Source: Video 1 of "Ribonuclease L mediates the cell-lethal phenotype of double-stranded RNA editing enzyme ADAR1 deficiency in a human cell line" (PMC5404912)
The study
The authors use CRISPR/Cas9 to knock out genes in human A549 lung adenocarcinoma cells, and test how the double-stranded RNA editing enzyme ADAR1 and the RNA-cutting enzyme RNase L affect cell survival.

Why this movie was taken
It is one of four movies comparing two cell lines (RNASEL knockout, and RNASEL-ADAR1 double knockout), each transduced with a lentivirus carrying either wild-type or catalytically inactive (R667A) RNase L. Here, RNASEL knockout cells with intact ADAR1 receive wild-type RNase L; no double-stranded RNA is added. The condition comes from the caption and file order; no label in the frames gives it. Single panel, IncuCyte live imaging: grey transmitted-light image with two dyes. Sytox-Green (green) enters only dead cells; Syto 60 Red (red) enters all cells and is used to count total cells. Printed clock: day 0, 0:00 to day 3, 0:00 (0–72 h after transduction), 25 frames, so about 3 h apart if evenly spaced. Scale bar 200 µm; field 0.95 × 0.71 mm.

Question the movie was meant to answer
After wild-type RNase L is introduced into these cells, does the amount of cell death relative to total cells change over 72 h, and if so, when?

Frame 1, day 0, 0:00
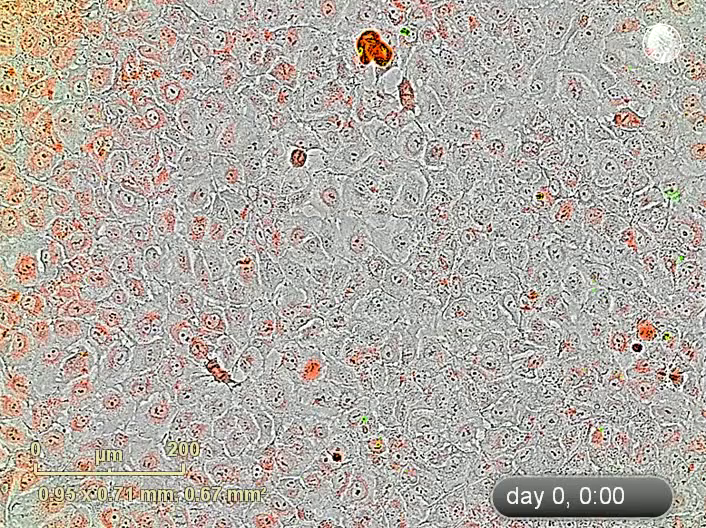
These A549 cells are lung epithelial tumour cells whose own RNASEL gene has been knocked out, and the lentivirus is meant to give them back a working copy. From other work, RNase L is made as an idle monomer. When OAS enzymes sense double-stranded RNA they make 2-5A, which pairs RNase L into an active nuclease that cuts single-stranded regions of cellular RNAs, including rRNA; sustained cutting can end in apoptosis. ADAR1, intact here, converts adenosines to inosines in the cell's own duplex RNA, making it a poorer trigger. With no double-stranded RNA added, the movie asks whether restored RNase L stays quiet or kills.

At the start the culture is healthy: the cells form a nearly continuous, spread sheet, and their oval nuclei with dark, distinct nucleoli suggest active ribosome production. Sytox-Green marks only a few small spots, so few cells have lost membrane integrity. A few compact, rounded cells strong in Syto 60 could be dividing, detaching or dying. Syto 60 is patchy and stronger toward one edge, probably partly from uneven background, so faint cells still count as present. Little new RNase L is probably present yet, since the virus must enter, reverse-transcribe and integrate first, making this a baseline.

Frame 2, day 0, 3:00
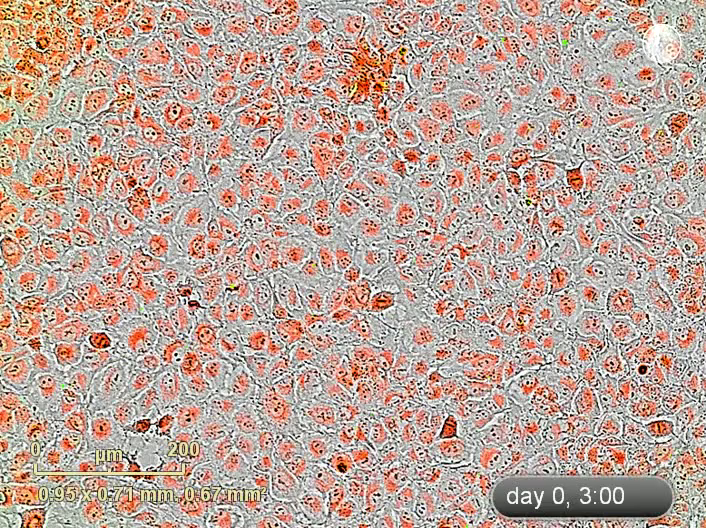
The living cells are mostly taking up Syto 60, and there is no sign yet of a death response. Nearly every cell now carries the dye, often as a cap or ring beside a paler nucleus. As Syto 60 is a membrane-permeant nucleic-acid dye, it is probably binding cytoplasmic RNA or collecting in organelles. Three hours is too short for proliferation to explain so broad a rise, so this signal should not yet be read as more cells. The faint staining noted earlier now looks mainly like incomplete dye loading, with uneven background a lesser factor.

Sytox-Green still marks only scattered small spots, so most membranes remain intact, and the sheet stays spread with distinct nucleoli. Near the upper edge, a compact clump appears to have given way to a flatter, branching patch, perhaps cells attaching and spreading. Scattered dark, contracted cells remain, mostly Sytox-negative. Provirus-driven RNase L is probably still scarce, so this quiet interval does not test its toxicity.

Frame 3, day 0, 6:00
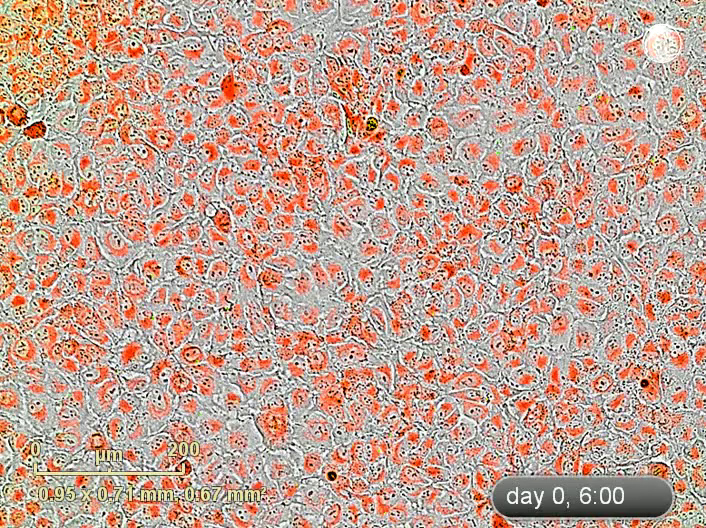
The culture is still turning over normally, with no rise in death. The dark, contracted cells seen at 3 h have mostly gone from their places, while others have appeared, including a neighbouring pair at the left edge. They are strong in Syto 60 but mostly Sytox-negative. Rounding that lasts less than about 3 h and leaves no corpse fits mitosis better than death, although some cells could have detached and the division itself falls between frames.

Living cells have gathered more Syto 60, now often as a dense crescent beside a paler nucleus. This probably reflects continued loading into the organelle- and RNA-rich cytoplasm, so brightness still cannot be read as cell number. Nucleoli remain distinct and the sheet spread.

Sytox-Green stays confined to scattered specks and one rounded body beside the branching patch near the upper edge, perhaps an isolated dying cell. At 6 h, vector-encoded RNase L is probably still scarce, so this remains baseline.

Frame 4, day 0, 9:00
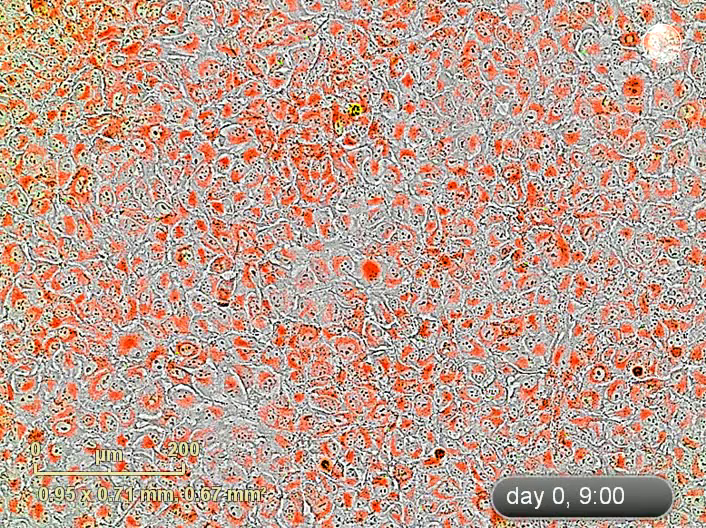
The culture remains in its low-death baseline, and the sheet looks more tightly packed, with fewer open grey areas between cells. Cell spreading, movement and some division could all contribute, though a slight change in focus could exaggerate the effect. Syto 60 staining has changed little since 6 h, suggesting that dye loading is nearing a plateau.

The rounded cells now separate into two kinds. The pair at the left edge is gone without leaving Sytox-positive corpses, still compatible with mitosis or detachment. Two small, very dense bodies in the lower half, one near the middle and one to the right, have been there since 0 h. Nine hours is far too long for an ordinary mitosis, so they are probably shrunken dying cells or remnants that were already dying before any vector-made RNase L could act. A third dense body has newly contracted to the right of the middle one and still excludes Sytox.

The Sytox-positive body by the branching patch also persists, supporting an isolated death, while the patch itself now blends into the sheet. Sytox-Green has not spread to neighbours, and nucleoli remain distinct, so there is no sign of widespread RNase L toxicity, though little of the enzyme may yet have been made.

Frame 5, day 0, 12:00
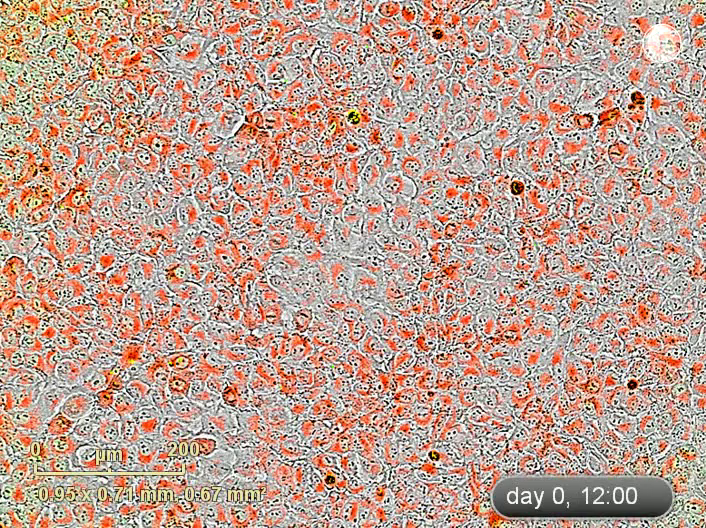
A few cells are now moving through death, but as scattered individuals in an otherwise intact sheet. The body in the lower half that contracted between 6 and 9 h, and was essentially Sytox-negative then, now begins to carry Sytox-Green. Its shrinkage therefore came before membrane failure by about 3 to 6 h, an order that suits apoptosis ending in secondary necrosis. The two dense bodies present since the start still largely exclude the dye, so a shrunken cell can keep its membrane sealed for at least 12 h. The death by the former branching patch remains Sytox-positive.

More cells have contracted into dark, Syto 60-rich bodies, mostly in the upper right, where a strongly stained spread cell appears to have been replaced by a compact, two-lobed body. Most are Sytox-negative, so they could be mitotic or in early death; whether they persist should help tell. Small Sytox spots also accompany a few contracted cells toward the lower left, possibly debris or local membrane damage.

Neighbouring nuclei keep distinct nucleoli, with no sign of widespread collapse. Vector-made RNase L may only be starting to accumulate, so background turnover explains these few deaths at least as well.

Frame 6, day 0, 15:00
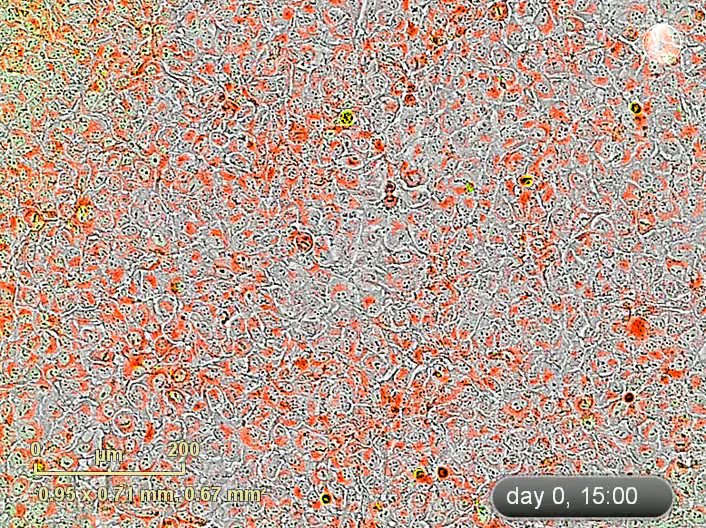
Several cells that had already contracted have now lost membrane integrity, so Sytox-positive deaths rise slightly but stay scattered. The two-lobed body at the upper right, a compact body below and to its left, and one near the lower edge were essentially Sytox-negative at 12 h and now carry the dye. The last of these had been a dense body since 0 h, so it kept its membrane sealed for at least 12 h after shrinking, whereas the body that leaked at 12 h took only about 3 to 6 h. Shrinkage then leakage is thus repeated at very different speeds, supporting apoptosis with secondary necrosis. The other dense body present since 0 h, at the lower right, still excludes Sytox.

Division is probably continuing alongside. Two rounded cells with a dark central bar at 12 h, resembling metaphase plates, are no longer recognisable, while a new round, barred cell and a closely apposed rounded pair have appeared near the centre. None of these is Sytox-positive.

Neighbours keep distinct nucleoli and the sheet remains continuous. Restored RNase L could be starting to contribute, but so few isolated deaths still fit ordinary turnover or transduction stress, and the cell that was already shrunken at 0 h cannot be blamed on it.

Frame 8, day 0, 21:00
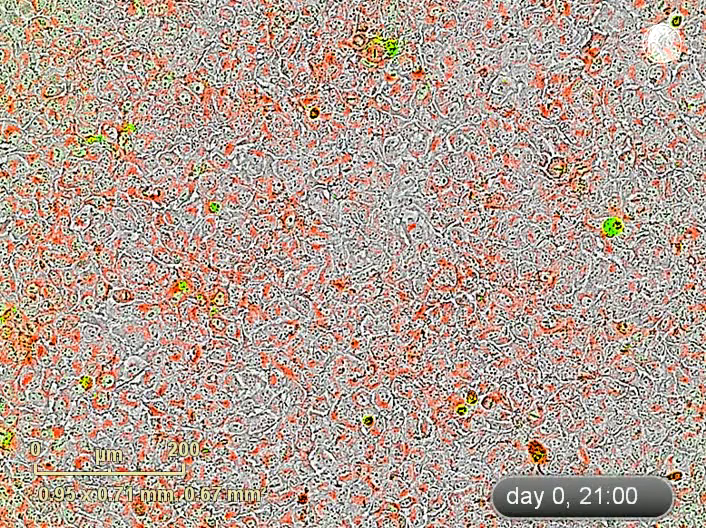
The culture is losing a few more cells while most keep living and dividing, so death is rising slightly but has not spread. By 18 h, several cells in the left half gain Sytox-Green patches, some beside apparently intact neighbours. By 21 h, a large, strongly Sytox-positive body has appeared in the right half where no contracted precursor stood out at 18 h. It could be a fast death or a dead cell that drifted in, so visible shrinkage does not always come first. The field has also shifted, so deaths at the lower and left edges may only be newly in view; allowing for this, several older corpses persist.

The round, barred cell and rounded pair near the centre were gone by 18 h without Sytox-positive remains, and an oval cell at left now shows paired bars resembling anaphase, supporting mitosis. Syto 60 looks thinner, but nucleoli stay distinct and the sheet continuous. RNase L is probably accumulating by now; these scattered deaths do not yet separate its toxicity from transduction stress or turnover.

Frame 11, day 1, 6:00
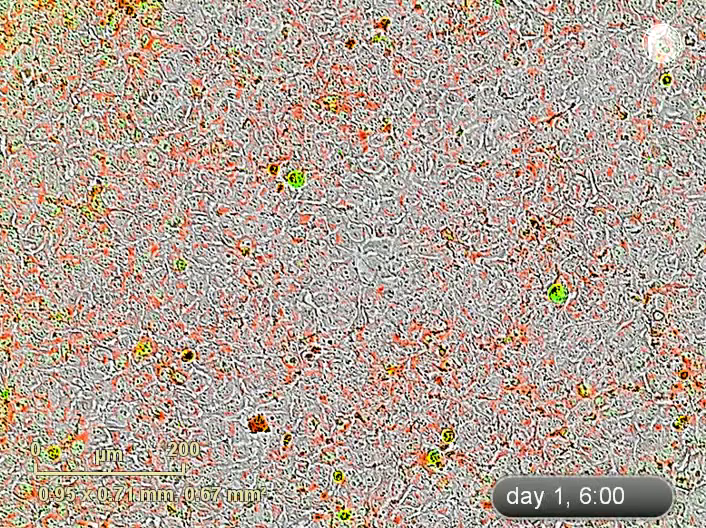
By 30 h, cells are still dying one at a time or in small groups, so deaths rise modestly without a wave. In the left half, a cell beside the persistent Sytox-positive patch still had a pale nucleus at 24 h, contracted by 27 h, and was compact with a Sytox-positive rim by 30 h. A dark body above it, contracted since 21 h, leaks in stages: it carries a thin Sytox rim from 21 to 24 h, a fuller one at 27 h, and by 30 h its stained area has roughly tripled into a large, bright disc. This suggests partial permeability followed by final rupture, perhaps with swelling or spread of its DNA, so membrane failure need not be a single step. An older corpse nearby is losing Sytox signal, perhaps as its DNA degrades, so a corpse count can understate cumulative death.

The large Sytox-positive body from 21 h has slid about 40 µm against its neighbours between 27 and 30 h, favouring a loosely attached dead cell over sudden death in place.

The sheet stays continuous while Syto 60 thins, probably through dye dilution or loss. RNase L should now be accumulating, yet most cells tolerate the conditions, consistent with it remaining largely idle.

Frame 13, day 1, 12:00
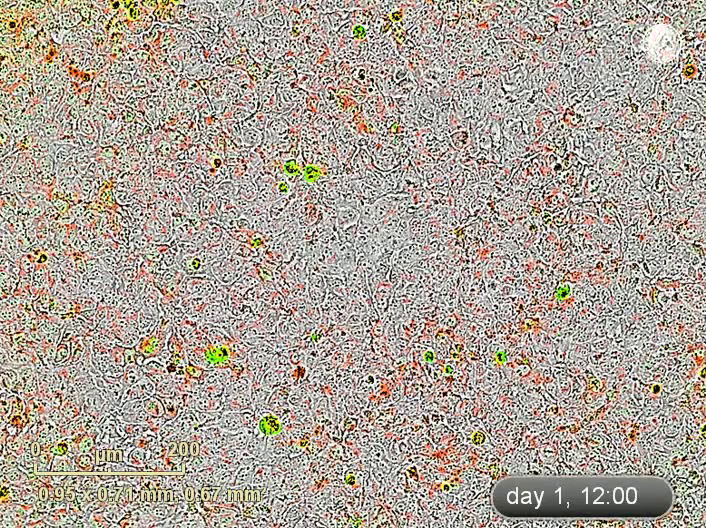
By 36 h the culture is losing cells somewhat faster, because several that had already begun to die now lose membrane integrity close together in time. In the lower left, an angular, Syto 60-rich body is mostly Sytox-negative at 30 h, gains a bright rim by 33 h and is round and strongly Sytox-positive by 36 h. Two dark companions of an established corpse in the upper left half follow it, leaving a Sytox-positive trio. Compact dark bodies right of centre at 33 h probably gave rise to some of the new Sytox-positive cells there. The large corpse in the right half has meanwhile shrunk, suggesting breakdown.

The sheet remains continuous, with distinct nucleoli, so most cells are surviving. Lentiviral expression typically builds over 24–48 h, so RNase L could now contribute, but crowding, transduction stress and turnover remain possible. Thinner Syto 60 without matching cell loss makes its area an unreliable denominator.

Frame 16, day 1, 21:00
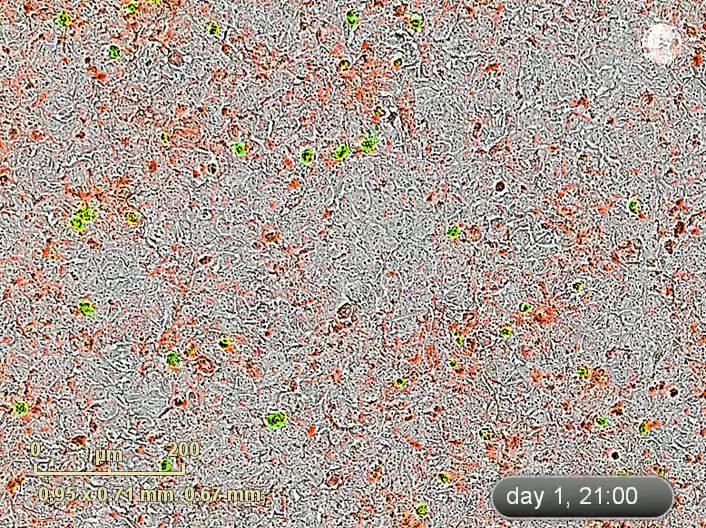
Between 36 and 45 h, death continues as a slow trickle matched by fading: new cells lose membrane integrity while older corpses dim, so the standing number of strongly Sytox-positive bodies hardly changes, at about 30. In the upper left, a cluster of small dark fragments at 39 h carries Sytox-Green at 42 h and only a small remnant by 45 h. This sequence fits apoptotic fragmentation, then secondary necrosis. Near the left edge, a contracted body at 42 h gains a Sytox-positive rim by 45 h beside a corpse pair, while a dark body right of centre still excludes the dye. The smallest member of the earlier trio loses Sytox but stays Syto 60-rich, again suggesting DNA breakdown or loss.

Syto 60 patches have strengthened slightly, so the earlier thinning cannot be dye dilution alone; uptake or background probably varies too. The sheet remains continuous. If RNase L is now well expressed, most cells tolerate it, consistent with little 2-5A, though the movie measures neither.

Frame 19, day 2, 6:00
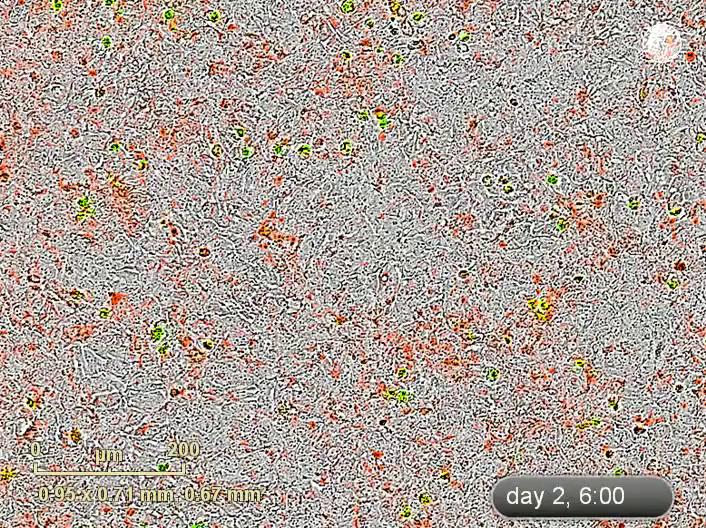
Between 45 and 54 h, deaths begin to edge ahead of corpse breakdown: the number of Sytox-positive bodies creeps up, from about 35 to 55 in the field, while the total stained area stays flat because each corpse is smaller or dimmer. In the lower left half, a large body turns up strongly Sytox-positive beside an older corpse at 51 h and has already shrunk by 54 h. A corpse further up that side fades to a faint remnant over 9 h. The large lower corpse loses most of its Sytox signal between 45 and 48 h, but its dark, compact remains stay in place to 54 h, so it lost stainable DNA rather than detaching. The row above centre gains new members even as some older ones dim.

Contracted cells still leak at different rates. A group of rounded bodies in the upper right half shows weak Sytox rims by 54 h, whereas dark bodies in the left half and lower right largely exclude the dye for all 9 h. A Syto 60-rich patch at right becomes mixed with Sytox, either dying in place or carrying corpses.

The sheet remains continuous. Any RNase L now present is not causing culture-wide killing, consistent with intact ADAR1 limiting its activation, though this movie alone cannot show the cause.

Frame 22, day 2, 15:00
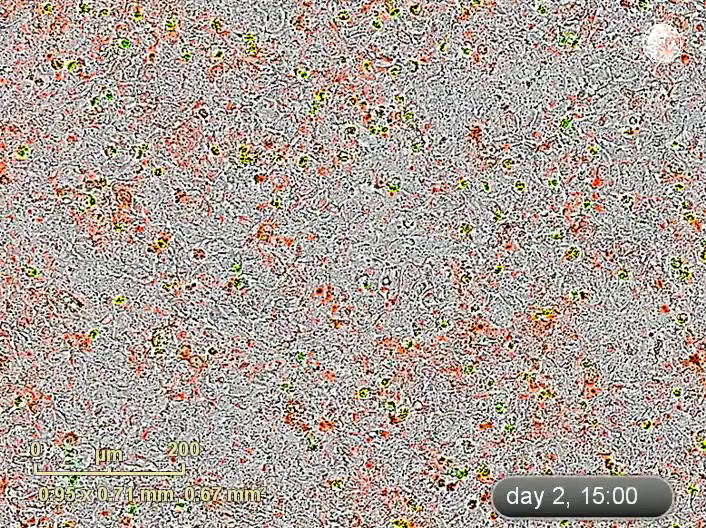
New deaths are now outnumbering corpses that disappear: between 54 and 63 h Sytox-positive bodies increase from about 55 to between 80 and 90. They appear across most of the field, without a spreading front. Their total stained area stays nearly flat and strongly stained bodies become fewer, so the rise is made of small or weakly stained bodies: freshly leaking cells with thin rims, plus dimming corpses. The weakly rimmed group in the upper right half has become several distinct Sytox-positive cells, and dark bodies near the upper centre at 57 h are followed by a positive cluster. In the left half, a Syto 60-rich body gains a Sytox rim by 63 h, while a neighbouring contracted body still largely excludes the dye.

Older corpses are breaking down meanwhile. The bright pair in the lower left half dims by 63 h, and a cluster above it breaks into smaller, weaker pieces, so fragmentation could inflate the apparent rise.

The sheet remains continuous, so most cells survive. RNase L activity in a subset could contribute, but crowding, nutrient depletion or transduction stress could do the same; this movie alone cannot separate them.

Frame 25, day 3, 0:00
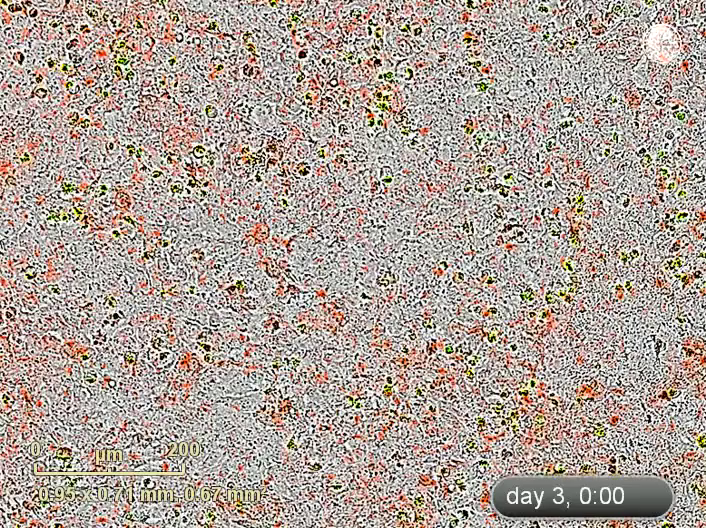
Between 63 and 72 h the culture keeps a high standing load of dead cells, still without collapse: Sytox-positive bodies number roughly 80 to 95, no longer clearly climbing, and individual corpses keep getting dimmer. What does rise by 72 h is the number of dark, rounded bodies, which almost doubles in the last 3 h, mainly in the upper half. About half of them exclude Sytox and others show only a thin rim, so they could be the next cells to die, or detaching or dividing ones, and a small focus change could make some easier to see.

Sytox-positive bodies lie somewhat closer together than chance at 72 h, partly because the upper half holds more of them. Left of centre, a few gather around a large, whorled, Syto 60-rich cell that itself excludes Sytox, though hardly more than in other dense spots. Neighbours may share a local stress, but loose corpses could also collect, so death need not be spreading. The contracted body noted at 63 h still largely excludes the dye.

Overall, death stays low for about a day, rises modestly by 36 h, then climbs again from about 51 h to a plateau after 63 h, while most of the sheet survives. In the companion movie, the same cells given inactive R667A RNase L show a late rise at least as large, so these late deaths do not appear to need the nuclease activity; crowding, nutrient loss or transduction stress are likelier causes.

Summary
RNase L normally waits as an inactive monomer until OAS enzymes sense double-stranded RNA and make 2-5A (PMC6669771), while ADAR1 edits cellular duplexes to limit that trigger. These A549 cells keep ADAR1 and should regain RNase L from the lentivirus, but the movie shows neither the enzyme nor its activity.

From 0 to 9 h the cells formed a spreading, tightening sheet with distinct nucleoli and very few Sytox-positive bodies, while Syto 60 loaded. Short-lived rounding and apparent metaphase or anaphase figures suggested division. At 12–21 h isolated contracted cells began to leak, one of them already shrunken at 0 h. Deaths rose modestly to 36 h, singly and in small groups, then new deaths and fading corpses balanced to 45 h. From about 51 h Sytox-positive bodies multiplied, reaching a plateau at 63–72 h, but they were small and weakly stained; at 72 h many dark, rounded, mostly weak or Sytox-negative bodies joined them. The sheet still appeared continuous, so most cells probably survived, although individual cells had become hard to resolve.

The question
Yes, visible death increases. Strongly Sytox-positive bodies number about 2 at 0 and 9 h, 14 at 21 h and 28 at 36 and 45 h; counting weaker ones too, bodies rise from about 35 at 45 h to 55 at 54 h and roughly 80–95 at 63–72 h. Total stained area does not rise after 36 h, because each corpse dims or shrinks, so the late increase depends on counting bodies rather than signal. The number of bodies grows far more than the continuous sheet could plausibly have grown, so death relative to cells probably rises too. Syto 60 area jumps between 0 and 9 h, then falls about sixfold without matching cell loss, so it cannot supply a reliable ratio; it does the same with R667A RNase L, so this is not a sign of RNA cutting.

The companion movies help with cause. The same cells given inactive R667A RNase L show a similar slow start and at least as large a late rise (about 30 to 120 bodies from 45 to 72 h). Double-knockout cells given wild-type RNase L instead begin rounding at about 18–24 h, become crowded with hundreds of rounded bodies by 45 h and lose their sheet; with R667A the sheet stays. So the late death here probably does not come from RNase L's nuclease, and wild-type enzyme looks tolerated when ADAR1 is present. Each condition is one field, and expression is not shown, so this is a strong pattern rather than proof.

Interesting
First, many cells shrink before admitting Sytox, after delays from about 3 h to at least 12 h; one dense body present at 0 h still excluded the dye at 18 h. Some leak in stages, with a thin rim for hours before turning bright. This could be apoptosis followed by secondary necrosis at variable speed. I am fairly sure of the order, less of the mechanism; a caspase-3/7 reporter, with and without caspase inhibitor, would test it.

Second, corpses lose Sytox signal in place: one large corpse lost most of its stained area within 3 h while its dark remains stayed, and one small member of a trio stayed rich in Syto 60. DNA may be degrading or escaping while other dye-binding material remains. Confidence is moderate because focus also matters; a histone-tagged nucleus plus TUNEL staining could distinguish these.

Third, late Sytox-positive bodies lie somewhat closer together than chance at 72 h, with more in the upper half. Local stress, shared ancestry or collected loose corpses could explain this. Confidence is low, since spacing was no tighter than chance at 63 h; lineage tracking, gentle washing, and varied seeding density or medium renewal would help, with rRNA cleavage and 2-5A assays testing for RNase L activity.

